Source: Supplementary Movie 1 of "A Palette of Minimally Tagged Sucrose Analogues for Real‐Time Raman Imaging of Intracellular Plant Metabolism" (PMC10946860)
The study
The authors make sucrose analogues carrying very small Raman tags and test them as probes for following sucrose in live plant cells by stimulated Raman scattering (SRS) microscopy.

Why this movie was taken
It is a competition experiment. Live tobacco BY-2 cells are incubated with both ordinary sucrose and compound 6, an alkyne-tagged sucrose; Supplementary Movie 2 is the companion with compound 6 alone. A single panel shows the SRS signal at 2,116 cm-1, the alkyne peak of compound 6, in pseudo-colour (black to blue to white); untagged sucrose has no peak here. Compound 6 is also in the surrounding medium. There are 13 frames; "10 frames per second" is given, possibly the playback rate, and the real frame interval is not stated. No clock or scale bar is visible in the frames.

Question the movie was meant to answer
When ordinary sucrose is also present, where is the compound 6 signal, and does it change over time?

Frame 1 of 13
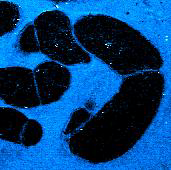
These tobacco BY-2 cells grow as short files of daughters that stay joined by shared cross-walls. Each cell has a porous wall, a plasma membrane, and typically a thin layer of cytoplasm around large vacuoles. Sucrose diffuses through walls, but crossing the membrane generally requires carriers such as proton-coupled SUT transporters; plant cells can also cleave it with wall invertase and import the hexoses, or take some up by endocytosis. The experiment asks whether compound 6 enters, and where it goes, when ordinary sucrose may compete for those routes.

At this point compound 6 is almost entirely outside the protoplasts: the alkyne signal fills the medium while cell interiors are near black, so the membrane is holding a steep difference. The tag also marks thin lines between sister cells, consistent with probe soaking into the cross-walls, the apoplast. The protoplasts appear to fill their walls, with no obvious plasmolysis, and none has flooded with probe, which argues for intact membranes.

Scattered bright specks inside several cells could be small compartments holding probe, but noise or non-Raman background from organelles is equally possible in one frame. Dark interiors mean little detectable probe, not none, and without the companion movie exclusion cannot be credited to competition.

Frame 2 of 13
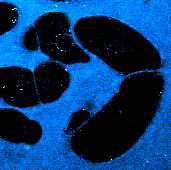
The plasma membranes still keep nearly all detectable compound 6 outside: cell interiors stay near black against the bright medium, so no measurable pool has built up in cytoplasm or vacuole over this interval.

The bright specks are what rearranged. They hold different positions but stay grouped in the same regions of certain cells, while the longest cell remains almost empty. Detector noise would scatter evenly, so noise alone, which I left open earlier, now looks less likely. Probably these are organelles or vesicles carried by cytoplasmic streaming, which in BY-2 cells runs on actin and myosin through strands and around the nucleus. They might hold endocytosed probe, but plastids or lipid bodies giving non-Raman background would move the same way, and the intervals are too coarse to track individuals.

The smallest end cells look altered and one cross-wall has faded, most simply a slight focus shift rather than shrinkage or probe leaving the wall.

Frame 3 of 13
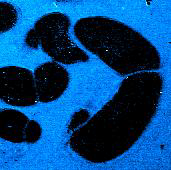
The plasma membranes still hold compound 6 out: cell interiors stay near black beside the bright medium, with no gradual filling in any cell.

The cross-walls probably still contain probe, even though two of them have become harder to see. The lines between the middle pair and beside the small upper end cell fade or break up, yet a line emerges between the lower-left sisters and the long file keeps its wall. Such opposite changes fit a shifted optical section better than probe washing out, since a thin wall that tilts blurs into the dark protoplasts on either side. This supports the focus shift suggested earlier.

That shift also weakens my streaming argument, because specks can enter or leave the section without moving within the cell. They vanish from the upper-left cell but form a finer cloud along the concave side of its neighbour, perhaps organelle-rich cytoplasm. Streaming may contribute; nothing here shows that specks are accumulating probe.

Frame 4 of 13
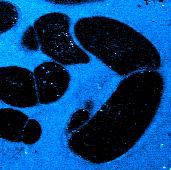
Compound 6 was evidently still in the cross-walls when they faded: the lines between the middle pair and beside the small upper end cell are back, while the wall in the long file keeps its brightness but broadens into a diffuse band, as a tilted wall would when cut at another level. Together with a cell newly cut at the top edge, this supports a shifted section rather than probe leaving and re-entering. These walls are probably dimmer than the medium because they are thinner than the optical spot and partly filled by polymer.

The protoplasts still show no general filling. Carrier uptake should first enrich the cytosol, which may be too thin to register, but substantial vacuolar storage should brighten large areas, and none have brightened.

The round middle cell now shows more specks, and those in its upper neighbour lie mostly in its midregion and along its concave side. Organelles or vesicles carried into the section would explain this as well as new endocytic uptake; their contents remain unidentified.

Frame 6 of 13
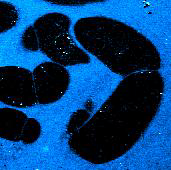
Cytoplasm, rather than vacuole, now looks like the home of most specks. In the middle pair they lie mainly just inside the cell edges, and in the long cell several sit against its margins, leaving the broad interiors empty. That is the layout expected where a large vacuole presses cytoplasm into a thin cortical layer. In the concave upper cell, specks form a loose ring around a dark, rounded area, possibly organelles clustered around the nucleus, as plastids often are in BY-2 cells. Streaming could redistribute them, though a changed section could too, and position alone cannot show that they contain compound 6.

The plasma membranes still keep the bulk of detectable probe outside: no protoplast brightens, and the earlier haze in the concave cell has thinned, so it was not the start of filling. The cross-walls remain traceable but vary in sharpness, giving no consistent sign of apoplastic loading or loss.

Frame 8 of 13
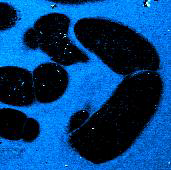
The cytoplasm is probably still redistributing its small bodies while the plasma membranes keep compound 6 out. In the left cell of the middle pair, specks that lay mainly along the edge now sit well inside the outline, and its round sister also has a bright one deep in its interior. Their shared wall faded, then sharpened again, yet the specks did not return to the edge. This makes transport along cytoplasmic strands crossing the vacuole more plausible, although the section is not identical: the small upper end cell has lost its visible cross-wall.

I should soften the purely cortical layout I proposed, and the possible nuclear ring in the concave cell: that ring has broken into a loose, slanting scatter, so it does not establish where the nucleus is.

No protoplast fills, and specks come and go without building up steadily. The bright medium still offers ample probe, so low supply does not explain the dark interiors; slow entry, competition or detection limits remain possible.

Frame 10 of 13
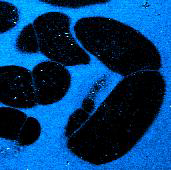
The plasma membranes keep compound 6 out at a second depth too. The small upper end cell broadens and its cross-wall returns, the outlines widen together by about 15% in total dark area, and the small dark body beside the long file, a faint shadow since the start that had nearly faded, turns sharp and dark with a new grainy streak beside it. Walled cells do not grow in such a joint step, so the section has moved. Its newly sampled interiors are equally dark, making a hidden filled region less likely.

Before that step, outlines barely changed, yet specks in the left middle cell gathered against the shared wall while those in its round sister shifted along the outer side. That fits streaming, but the long file's cross-wall dropped at the same time to about a third of its brightness and blurred, so the section or its tilt was probably already changing. Streaming stays plausible rather than shown, and nothing shows what the specks carry.

The long cell shows only sparse specks and a faint grain no stronger than at the start, so nothing has built up there. The grainy streak might be a grazed cell surface or collapsed cell material; its identity is unclear.

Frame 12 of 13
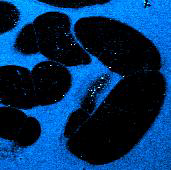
The body beside the long file is probably a cell, or the end of one, with an organelle-rich cortex that the section is now grazing. Over two steps its grainy streak darkens, widens and joins the small dark body, and bright specks crowd within it. As it appears it displaces the medium's signal, so it too excludes most compound 6. This makes a grazed surface likelier than collapsed material, though a damaged cell remains possible. Outlines widen by a further 7% or so, and cross-walls in the long file, the middle pair and the lower-left pair all fade almost to the level of the interiors while the medium stays bright, fitting another depth change better than probe leaving the apoplast, though the fading alone cannot exclude a real loss.

The brightest specks are informative: a few outshine the medium, some about twofold on the display. Simple fluid-phase endocytosis would trap probe at about bath concentration, and small vesicles should look dimmer still. They therefore need either concentrated probe or, more probably, non-alkyne background from lipid-rich or scattering organelles; photosynthetic pigment is an unlikely source, since BY-2 cells have lost photosynthesis (PMC10821431). A fragment outside the cells carries similarly bright points. The other protoplasts still show no general filling.

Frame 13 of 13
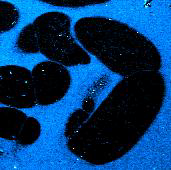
The plasma membranes end the movie as they began, holding detectable compound 6 outside: every protoplast stays near black, and none shows a lasting rise. The apoplast is still at least partly open to the probe. The line beneath the long cell's small neighbour returns clearly and that of the middle pair partly, but the lower-left wall stays very faint, and the long file's wall remains a thin trace at about a fifth of its opening brightness. The partial return fits a depth shift; the weakness that remains could also mean less probe in those walls.

The grainy body beside the long file pales as medium signal returns through it, and the small dark body stands apart again. This reversal favours a grazed cell surface over progressive collapse, though the two need not be one cell, as I suggested.

Specks thin out in the round cell and scatter through the concave one. Streaming and refocusing both fit, and their contents stay unidentified. Untagged sucrose may be outcompeting compound 6 for carriers, but slow uptake, rapid dilution or limited sensitivity would look the same. In the companion, identified as probe alone, cells that look intact are just as dark, so darkness here is not evidence of competition.

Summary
BY-2 cells sit in porous walls that let small sugars through, while the plasma membrane admits sucrose mainly through carriers. Across all 13 frames (real interval unknown), the alkyne signal of compound 6 fills the medium with no lasting decline and cell interiors stay near black. No protoplast or large vacuole filled. Thin lines at cross-walls show that probe probably reaches the apoplast between sisters. They are clear in frame 1 and fade and return in frames 2 to 8, then weaken: the long file's wall falls from about 0.7 of the medium to about 0.1 by frames 12 and 13, and the middle pair's from 0.4 to 0.05, recovering to 0.17. The section also moved: a cell enters at the top edge by frame 4, outlines narrow in frames 3, 8 and 9, and they widen together from frame 10, when a small dark body present from the start sharpens beside the long file and a new grainy streak joins it. Bright specks rearranged throughout, probably organelles carried partly by cytoplasmic streaming, without steadily accumulating.

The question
The movie answers this partly. With ordinary sucrose present, detectable compound 6 is in the medium and, faintly, the cross-walls. Interiors show no progressive uptake; only the specks and cross-wall lines change, and refocusing confounds both. The answer is clear for bulk filling at this display range, whose black floor can hide low cytosolic levels, but not for the specks' contents. The movie does not show that sucrose outcompetes the probe. In the companion, identified as probe alone, cells that look intact are equally dark. Two other cells there fill to about nine tenths of the medium or more: one is already filling in frame 1, and the other jumps from about 2% to 94% between frames 17 and 19. Such abrupt filling to bath level looks like membrane failure rather than carrier uptake, and shows that bulk entry is visible when it happens. Because intact cells are dark in both recordings, this point survives a swap of the two movies; cells, magnification and perhaps timing differ, so small uptake differences remain untested.

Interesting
A few specks outshine the medium and cluster in particular cells, notably the concave one. They could be probe-rich compartments or, more likely, organelles giving non-alkyne background; two-photon absorption and refraction can mimic SRS signal (PMC9841997), and specks also ring what look like nuclei in the companion. Confidence is moderate. Tune off 2,116 cm-1, image cells without probe, and co-label plastids, lipid bodies and endosomes.

Cross-wall signal is much weaker late than early, while the medium stays bright. A depth shift is likeliest, since earlier fades reversed and outlines widened at the same time; wall thinning by swelling cells, or altered probe access, is possible. Confidence is low. Take z-stacks with a wall stain and a clock, and vary osmolarity.

The grainy body beside the long file seems to contain crowded specks in partly excluded medium (frames 10 to 13). It may be a grazed, organelle-rich cell cortex, or a damaged cell. Confidence is low to moderate. Z-stacks with a viability dye would distinguish these, and faster imaging with and without actin disruption would show whether its specks stream.

